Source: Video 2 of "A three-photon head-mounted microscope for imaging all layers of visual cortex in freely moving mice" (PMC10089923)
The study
The authors build a head-mounted three-photon microscope of about 2 g, with a remotely operated focusing drive (z-drive) that slides the optical fibre tip to change imaging depth, and test it on mice exploring a linear track (96 x 9.7 cm).

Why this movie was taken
It tests the z-drive on a behaving animal. The mouse line expresses Cre in cortical layers 4 and 6, and a virus gives Cre-dependent jGCaMP7f, a calcium indicator. Left panel: visual cortex, jGCaMP7f fluorescence in green and label-free third-harmonic signal in blue, ten-frame rolling average; text above names the current depth or action. During the movie the operator changes focus depth and, in layer 4, also shifts the field of view sideways with the scanner. Right panel: overhead visible-light camera, with head-mounted infrared LEDs marked white (outer front), red (outer left) and green (outer right). Playback is three times real speed. Acquisition is normally 10.6 frames per second; field up to about 300 x 300 µm. No scale bar or clock is visible in the frames supplied.

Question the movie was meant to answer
What is seen in each colour channel as the focus and field are moved remotely, and what does the mouse do meanwhile?

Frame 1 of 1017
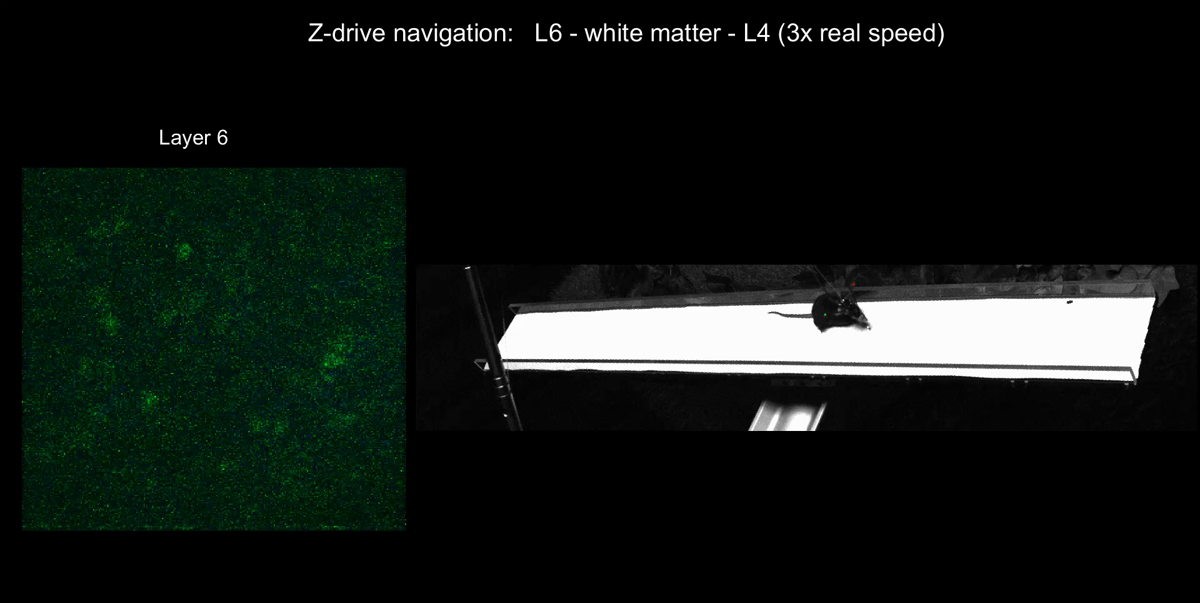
The system is the deep visual cortex of a freely moving mouse, where Cre limits jGCaMP7f to neurons of layers 4 and 6. In mouse cortex generally, layer 4 receives much of the visual thalamic input, while many layer 6 pyramidal cells project back to the thalamus and also influence layer 4. When such a neuron fires, calcium enters through voltage-gated channels, binds the indicator and brightens it for a few hundred milliseconds or longer. Third-harmonic light needs no label; it arises at optical interfaces, and lipid-rich myelin is a strong source, so the axon bundles of the white matter beneath layer 6 should stand out in that channel. Moving the focus from layer 6 to white matter and up to layer 4 therefore tests whether cell bodies and myelinated axons replace each other as anatomy predicts, while the animal behaves.

At the start, the focus is in layer 6. A handful of scattered jGCaMP7f patches, some compact and about the size expected of a soma, rise faintly above photon noise; one frame cannot separate firing from resting indicator fluorescence. Third-harmonic signal is weak, with no fibre bundles, consistent with focus above the white matter. The mouse is partway along the track, its tail stretched behind it; whether it is walking is not yet clear.

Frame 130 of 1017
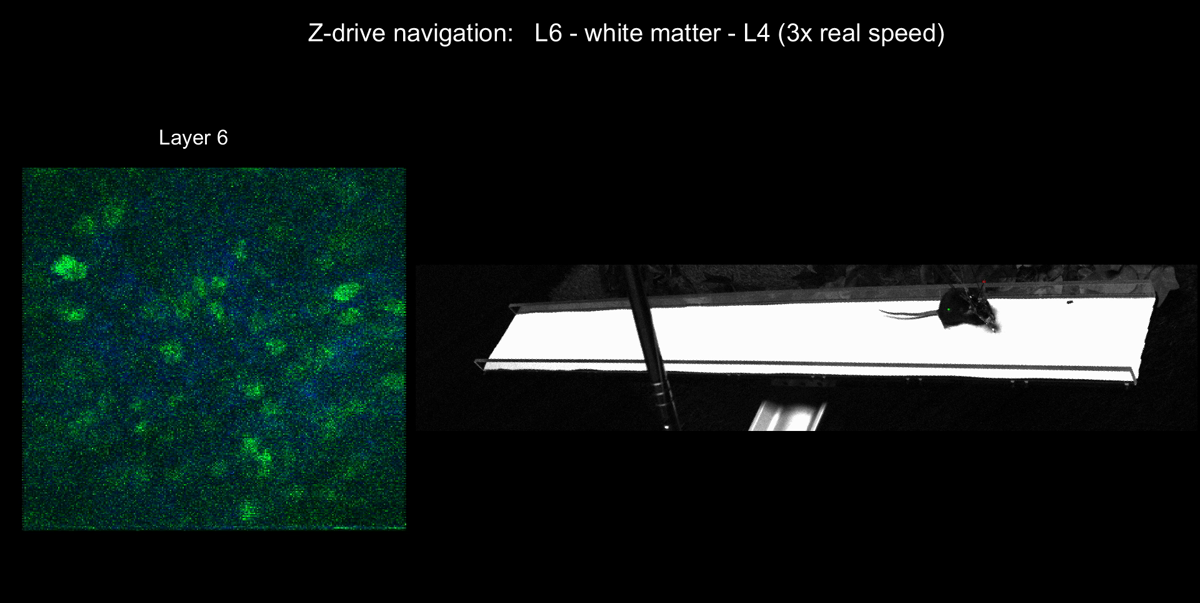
Layer 6 neurons give their first sign of firing here, while the mouse goes from standing to walking. The animal stays in place at first, so the stretched tail in the opening frame did not mean locomotion; it then walks along the track and finally turns its head toward the track's open side. While it still stood, one soma near the field centre brightened well beyond its steadier neighbours and later faded into them. That selectivity suggests a calcium transient from a burst of spikes, although a small axial shift could mimic it.

The later appearance of many more somata is weaker evidence for activity, because background and third-harmonic signal rise too, probably from higher excitation or detection gain. By the end, the soma pattern has rearranged and third-harmonic haze is stronger. Neurons cannot migrate this fast, so the imaged plane has probably shifted, perhaps deeper toward myelin. Somata still dominate and no fibre bundles appear, so this remains layer 6. Coupling of firing to walking cannot be judged.

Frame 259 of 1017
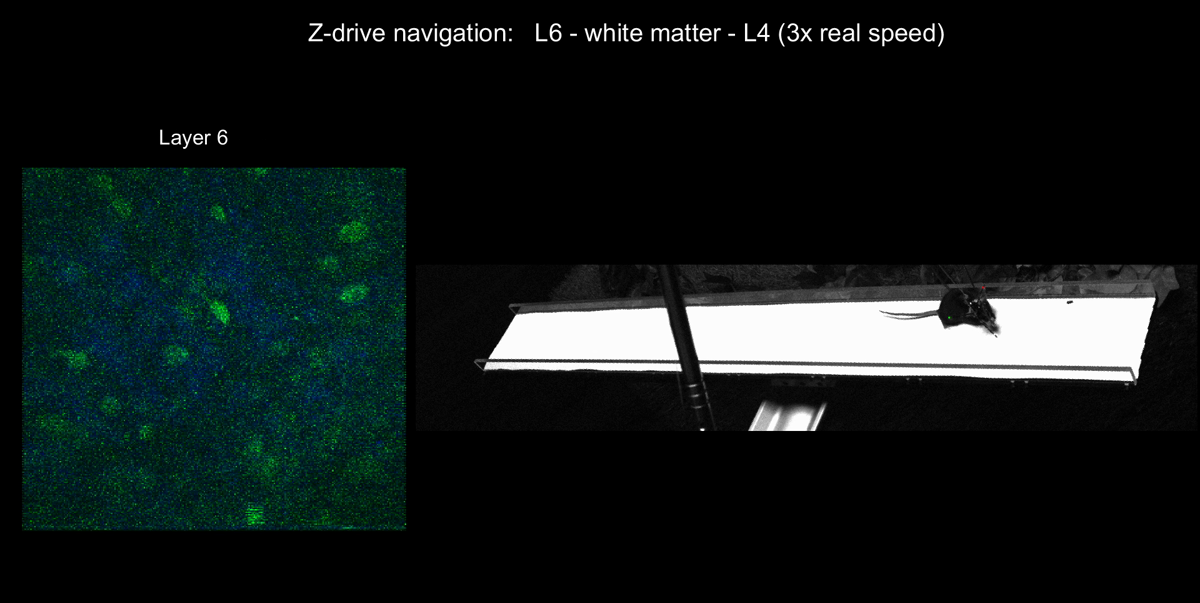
The imaged tissue passes from layer 6 somata into the myelinated fibre zone and back, while the mouse stays almost in place. Going deeper, most jGCaMP7f somata drop out and third-harmonic signal roughly doubles, as expected where lipid-rich myelin replaces cell bodies. Single views show only haze, but averaged over the mouse's still period it contains parallel oblique bands separated by dark gaps, probably bundles of myelinated axons; other three-photon work also sees white-matter fibres in this channel (PMC6329792). A few somata persist toward the edges, mostly in one corner. Central cells vanish first and return last, so the layer 6/white matter border or the focal surface is probably curved; deep layer 6b cells are another possibility. Midway through the stay, both channels dim together, which points to excitation or detection rather than myelin change.

On the way back the planes of the descent reappear in reverse order, and several somata, including an elongated one near the field centre, return to their old positions, so the same cells were recovered. That neuron brightened as focus neared it going down, vanished in the fibre zone and returned, somewhat dimmer than its earlier peak, so focus explains its brightness without firing. The brightest soma before the descent is missing, probably because it lies off-plane or is quiet.

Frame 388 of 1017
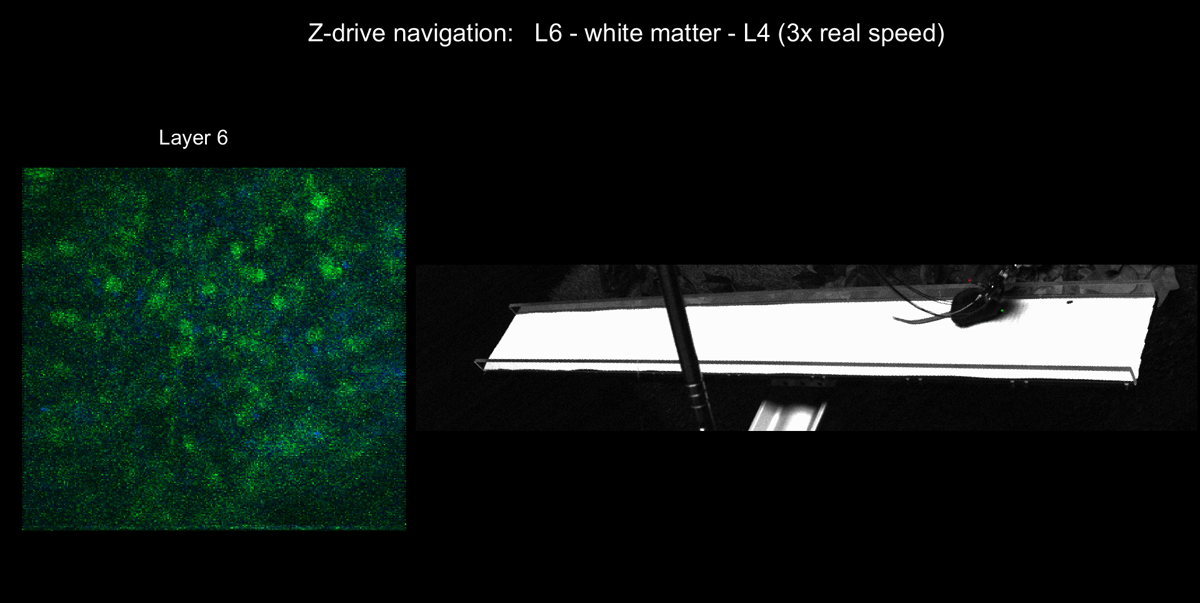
The focal plane climbs through layer 6, away from the white matter and into tissue more densely packed with labelled somata. At first it rises slowly: the jGCaMP7f patterns of the descent come back in reverse order, as far as the cells seen at the start, before new tissue appears above them. The central soma fades and one to its side brightens in that same reversed sequence, so the changing focus explains the exchange without calcium transients. Then the soma pattern is replaced repeatedly and becomes crowded, as successive sheets of neurons come into focus. Third-harmonic oblique bands, probably fibre bundles entering deep layer 6, give way to small bright specks and short streaks between the cells, perhaps single myelinated axons crossing the layer.

Some somata far outshine their neighbours and may be firing, but the general brightening also fits less light loss at shallower depth. Finally both channels dim together, so lower excitation or collection explains this better than neuronal silencing. The mouse stays put for most of the interval, then turns to the track's back wall, probably leaning or rearing there; no link to firing can be drawn.

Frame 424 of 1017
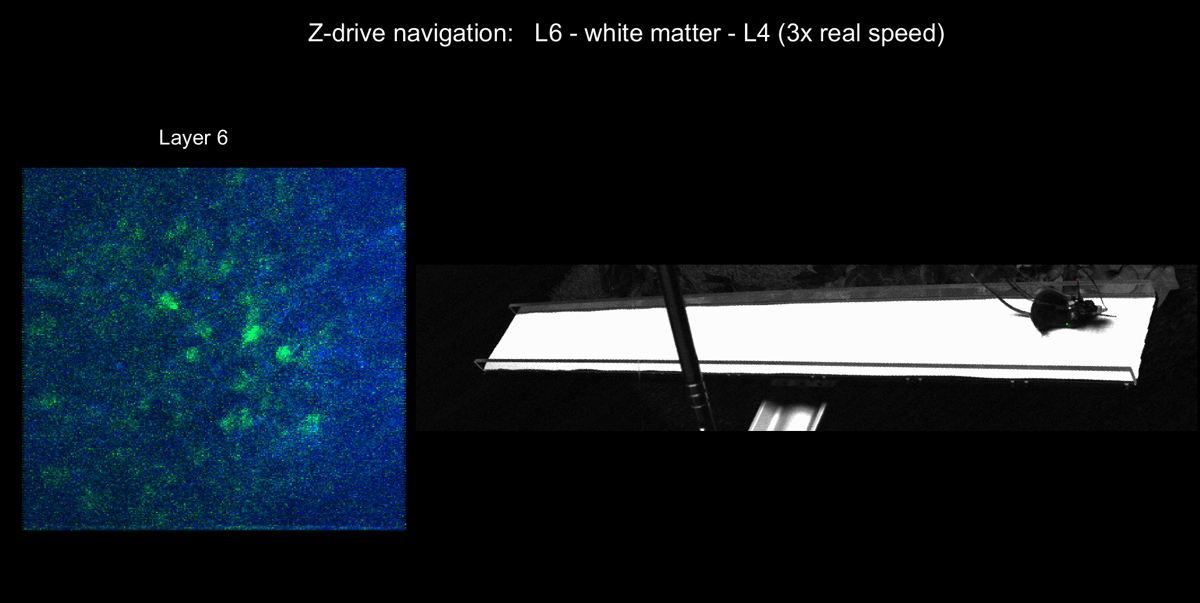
The focal plane keeps moving into tissue not seen before, so it is probably still climbing through layer 6. The somata of the previous plane are replaced, and none of the patterns passed on the way from the white matter clearly returns, which argues against sinking back toward it. Labelled somata thin out while third-harmonic signal builds smoothly into a haze, strongest on one side of the field. The jGCaMP7f background does not rise with it, so higher excitation is unlikely. The haze lacks the oblique bands seen near the white matter and shows only scattered specks, so myelin is a poor explanation; stray light or a detector gain change is possible.

During this passage, one soma on the side with less haze brightens well above its neighbours at a fixed position, then fades as another near the centre brightens. Separate calcium transients are possible, but axial movement could produce the same exchange. Meanwhile the mouse withdraws its head from the back wall, faces along the track, and steps forward with a brief head turn toward the open side. Moving the focus does not visibly stop it exploring.

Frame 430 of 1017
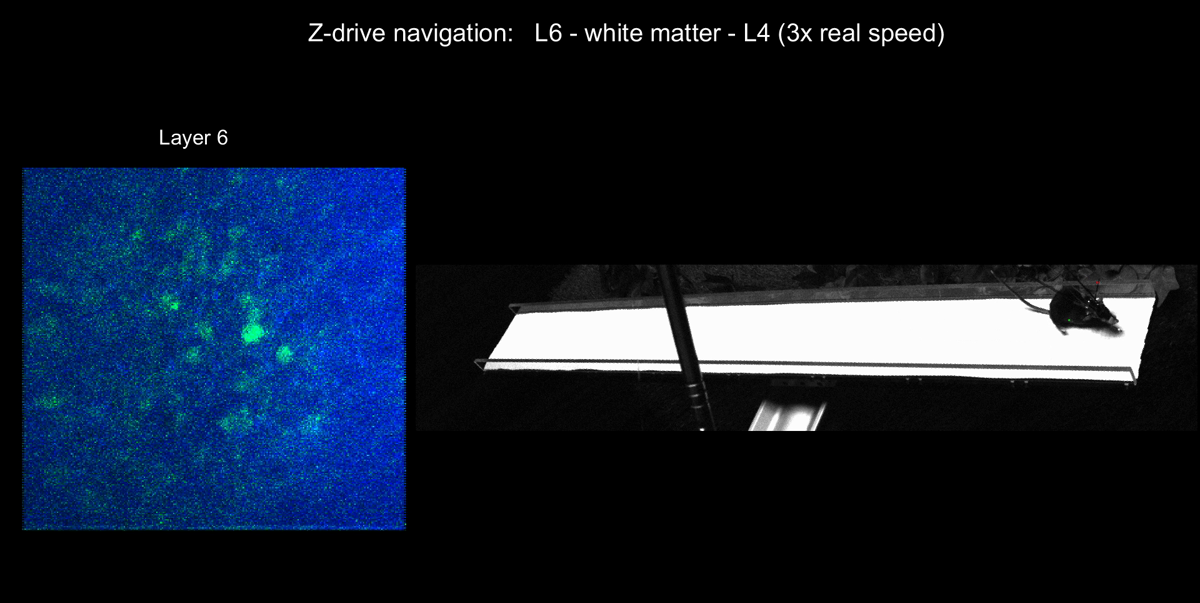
One layer 6 neuron near the field centre brightens sharply, perhaps because a burst of spikes loads its jGCaMP7f with calcium, but the focal plane is still moving around it. Its soma fills out into a compact, rounded cell body and gains about a third in brightness within roughly half a second of real time, faster than its neighbours change. Meanwhile several other somata dim and a few begin to emerge, all without sliding sideways. The cell could therefore be firing, coming into focus, or both, and the rolling average blurs its true onset.

Third-harmonic signal then jumps across the whole field, strongest on the side that already had more haze, while the somata change only gradually. A large step toward white matter should have replaced these cells, so stray light or higher detection gain fits better than myelin.

The mouse steps forward along the track and angles its head slightly toward the open side as the third-harmonic signal jumps. The soma was already brightening before this, and one coincidence cannot link its activity to the movement.

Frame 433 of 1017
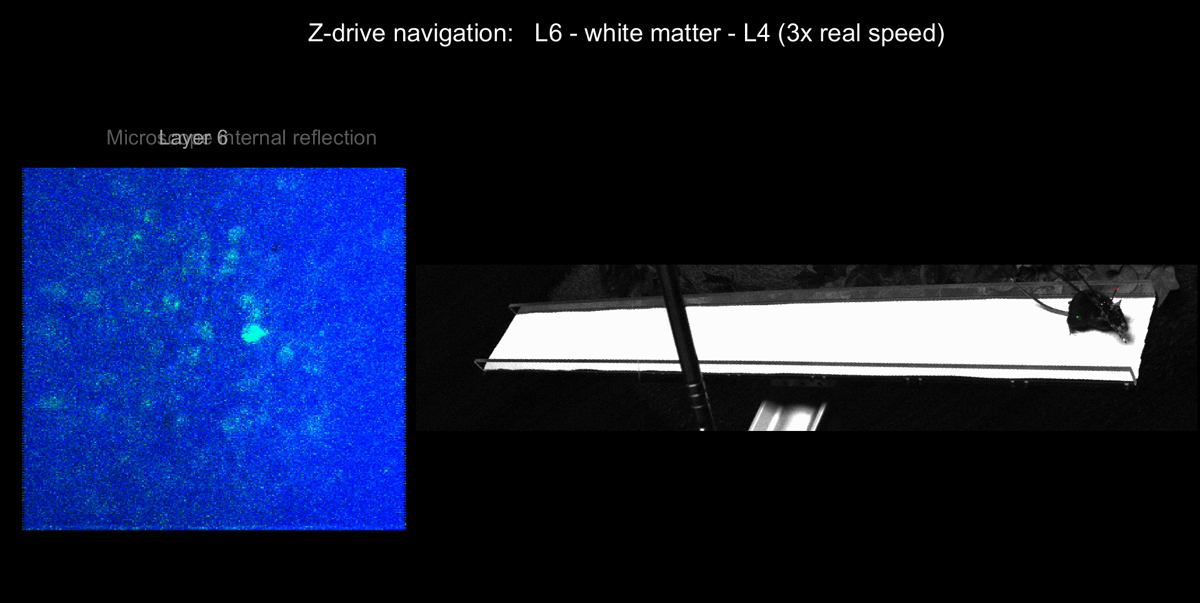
The layer 6 neurons are exchanged only slowly in the focal plane while a non-biological signal floods the third-harmonic channel. That signal roughly saturates one side of the field, yet the somata hold their positions, and the caption now fading in names a microscope internal reflection. The recent lopsided haze was therefore probably reflection, with no need for more myelin or an oblique layer border.

The bright neuron near the centre keeps its jGCaMP7f signal high, consistent with calcium still elevated after a burst of spikes, though good focus on this cell would also do it. Its nearest bright neighbour fades quickly and several other somata dim, while a few across the field strengthen. Opposite changes at fixed positions suggest that the plane is still creeping through the layer, and the rolling average hides the true kinetics.

The mouse continues toward the track's end and turns toward the open side, drawing its body into a more compact posture. Nothing here ties that movement to either neuron.

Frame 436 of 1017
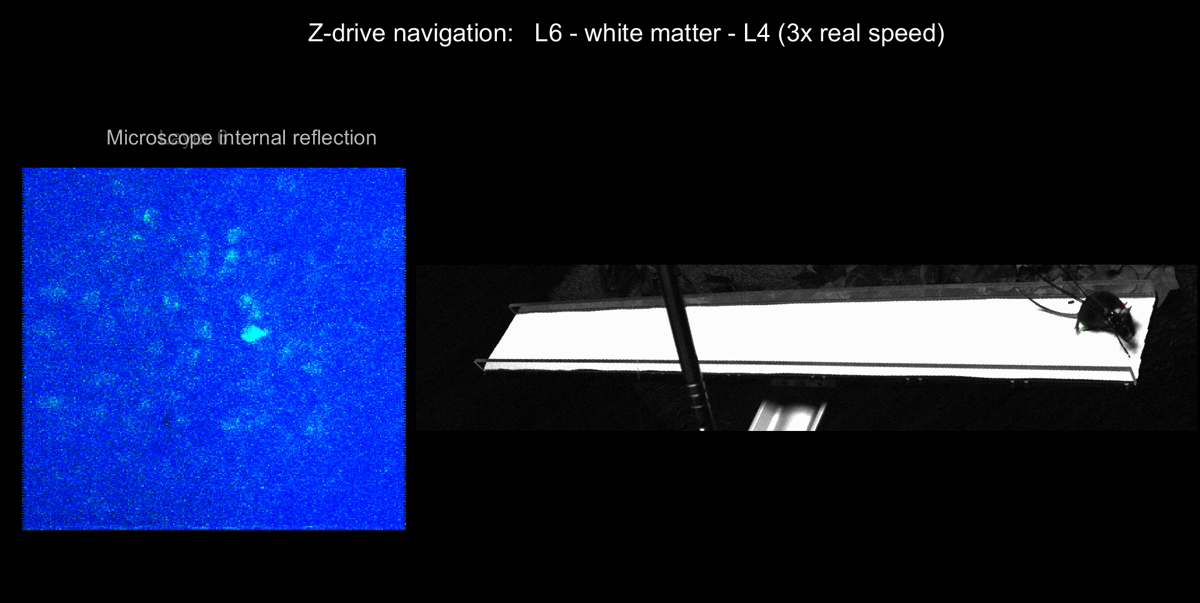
The same central layer 6 neuron remains in focus and still holds far more jGCaMP7f signal than its neighbours, consistent with calcium staying high after a burst. Its soma keeps its shape and place. That persistence is weak evidence for continued firing, because the rolling average carries over much of the earlier signal and the indicator outlasts the spikes.

Several other somata become fainter without moving, while a few farther from the centre become clearer. Loss of light would dim all of them, so a continuing slow shift of the focal plane fits better than silencing of unrelated cells; the jGCaMP7f background has not yet risen with the reflection. The reflection now covers nearly the whole field, so the third-harmonic channel cannot report myelin here.

Meanwhile, the mouse shifts slightly toward the track's end and continues turning its forebody toward the open side. The central neuron was bright beforehand and does not visibly change with the movement.

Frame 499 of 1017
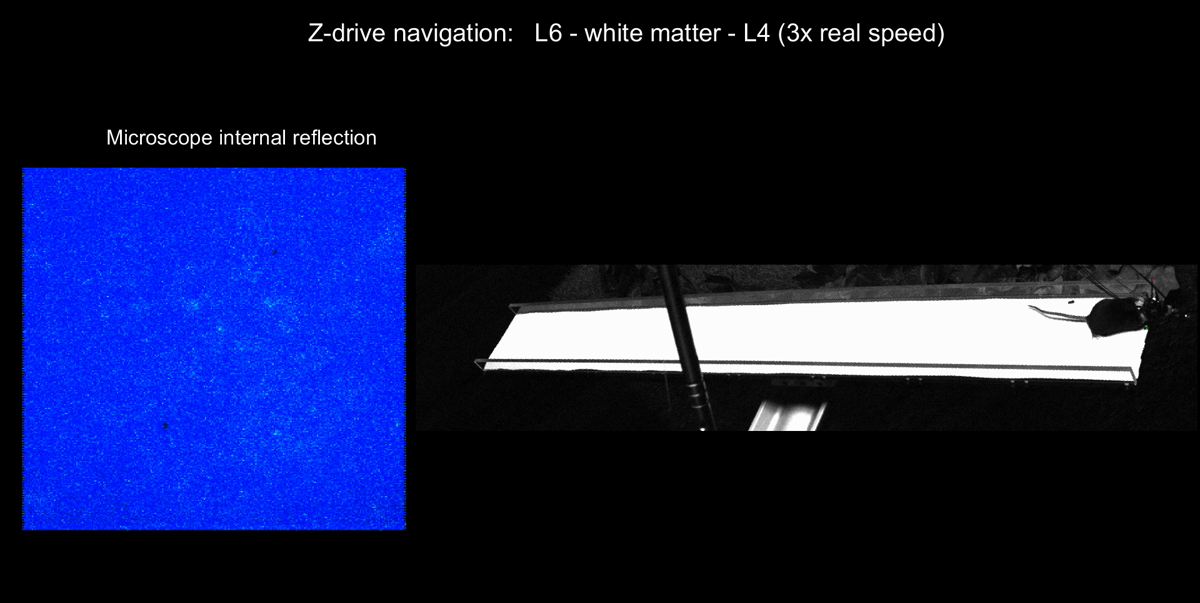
The layer 6 neurons become unreadable in this interval because the microscope's internal reflection swamps both channels, not because they stop firing. At first most of the same somata keep their places and the central neuron remains the brightest while declining slowly; it is then lost within a few frames as glare enters the jGCaMP7f channel, so the rest of its calcium decay cannot be followed. Both channels then saturate across the whole field, which could not come from tissue fluorescence or myelin, and the earlier somata are gone from view as the glare recedes. By the end only a few faint, soma-sized patches emerge. They do not overlie the former cells and could be neurons at another depth, or some of the same neurons displaced sideways and dimmed. A passage toward layer 4 is plausible given the planned route, but neither layer nor firing can be read here.

Meanwhile, the mouse swings back from the open side, then stretches its head over the corner at the track's end and stays nearly still, probably investigating it. It tolerates the adjustment without visible disturbance.

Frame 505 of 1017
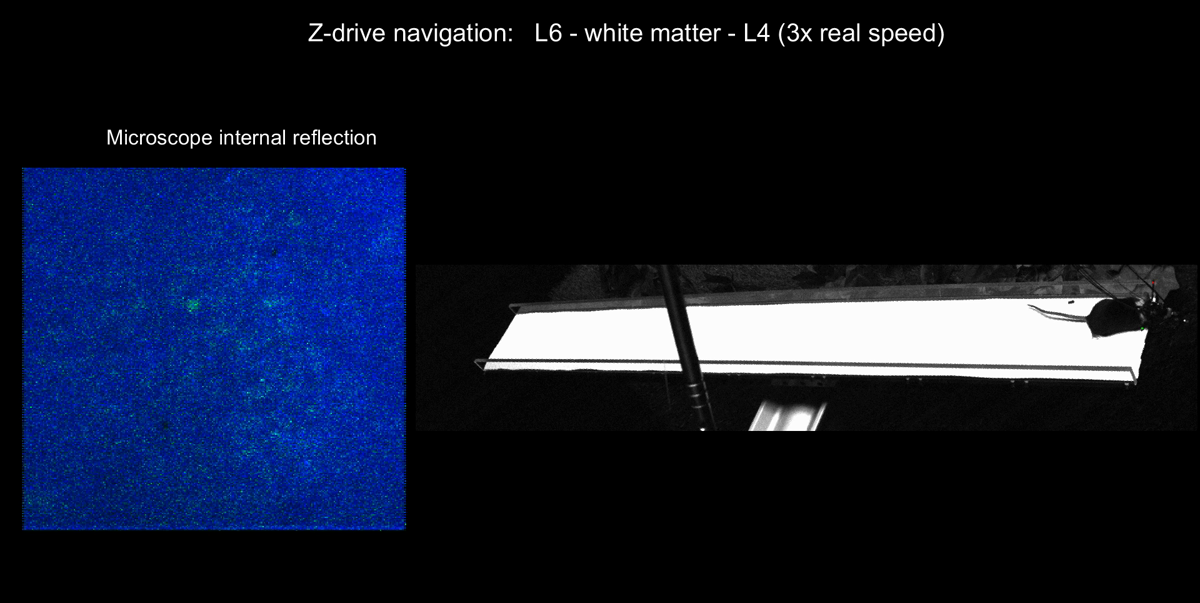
The tissue coming out of the glare is probably still moving through focus, because one labelled neuron gains signal of its own as the internal reflection recedes. This soma-sized jGCaMP7f patch just off the field centre was faint before and now stands out most clearly. It brightens while the jGCaMP7f background around it falls, so simple unmasking cannot explain it. It may be coming into focus or showing a small calcium transient; the pattern around it is also changing, which favours focus. A few weaker patches keep their positions. The rolling average could smooth over both a brief shift and an abrupt end to the reflection.

Third-harmonic signal is still a featureless haze, so myelin cannot be judged, and nothing yet identifies the layer. The mouse keeps its body and tail almost still, with its head over the corner at the track's end, making at most small head movements.

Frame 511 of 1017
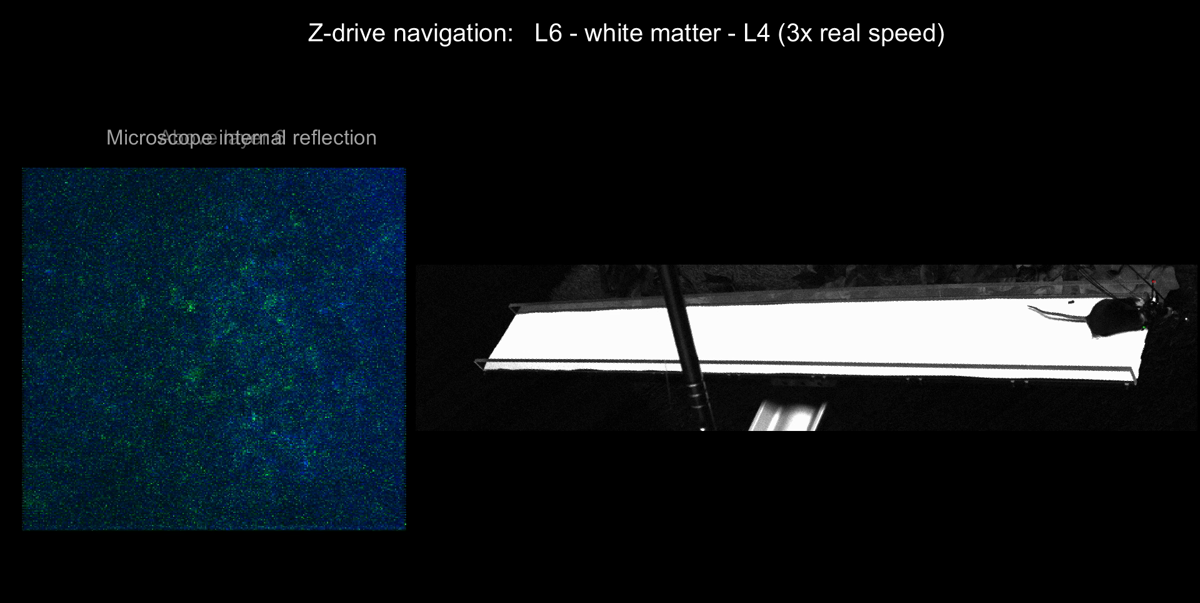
The focal plane now probably lies near or just above the top of layer 6, where labelled neurons should thin out: the incoming caption, still half faded, seems to read "above layer 6". Layer 5 lies there and this Cre line should leave its cells largely unlabelled, so the weak, diffuse jGCaMP7f between the patches may be dendrites of layer 6 cells rising toward layer 4, with some out-of-focus light.

The soma near the centre that had just brightened keeps its place but loses much of its signal, while a soma-sized patch below it, barely detectable before, now rivals it. The jGCaMP7f background changes little, so unmasking does not explain either change. One neuron could be clearing calcium as another begins to fire, but a plane still passing from one cell to the next fits both at once.

Third-harmonic haze falls fastest, leaving a few tiny specks, possibly short pieces of myelinated axon. The mouse stays nearly still over the corner, so no behaviour explains the exchange.

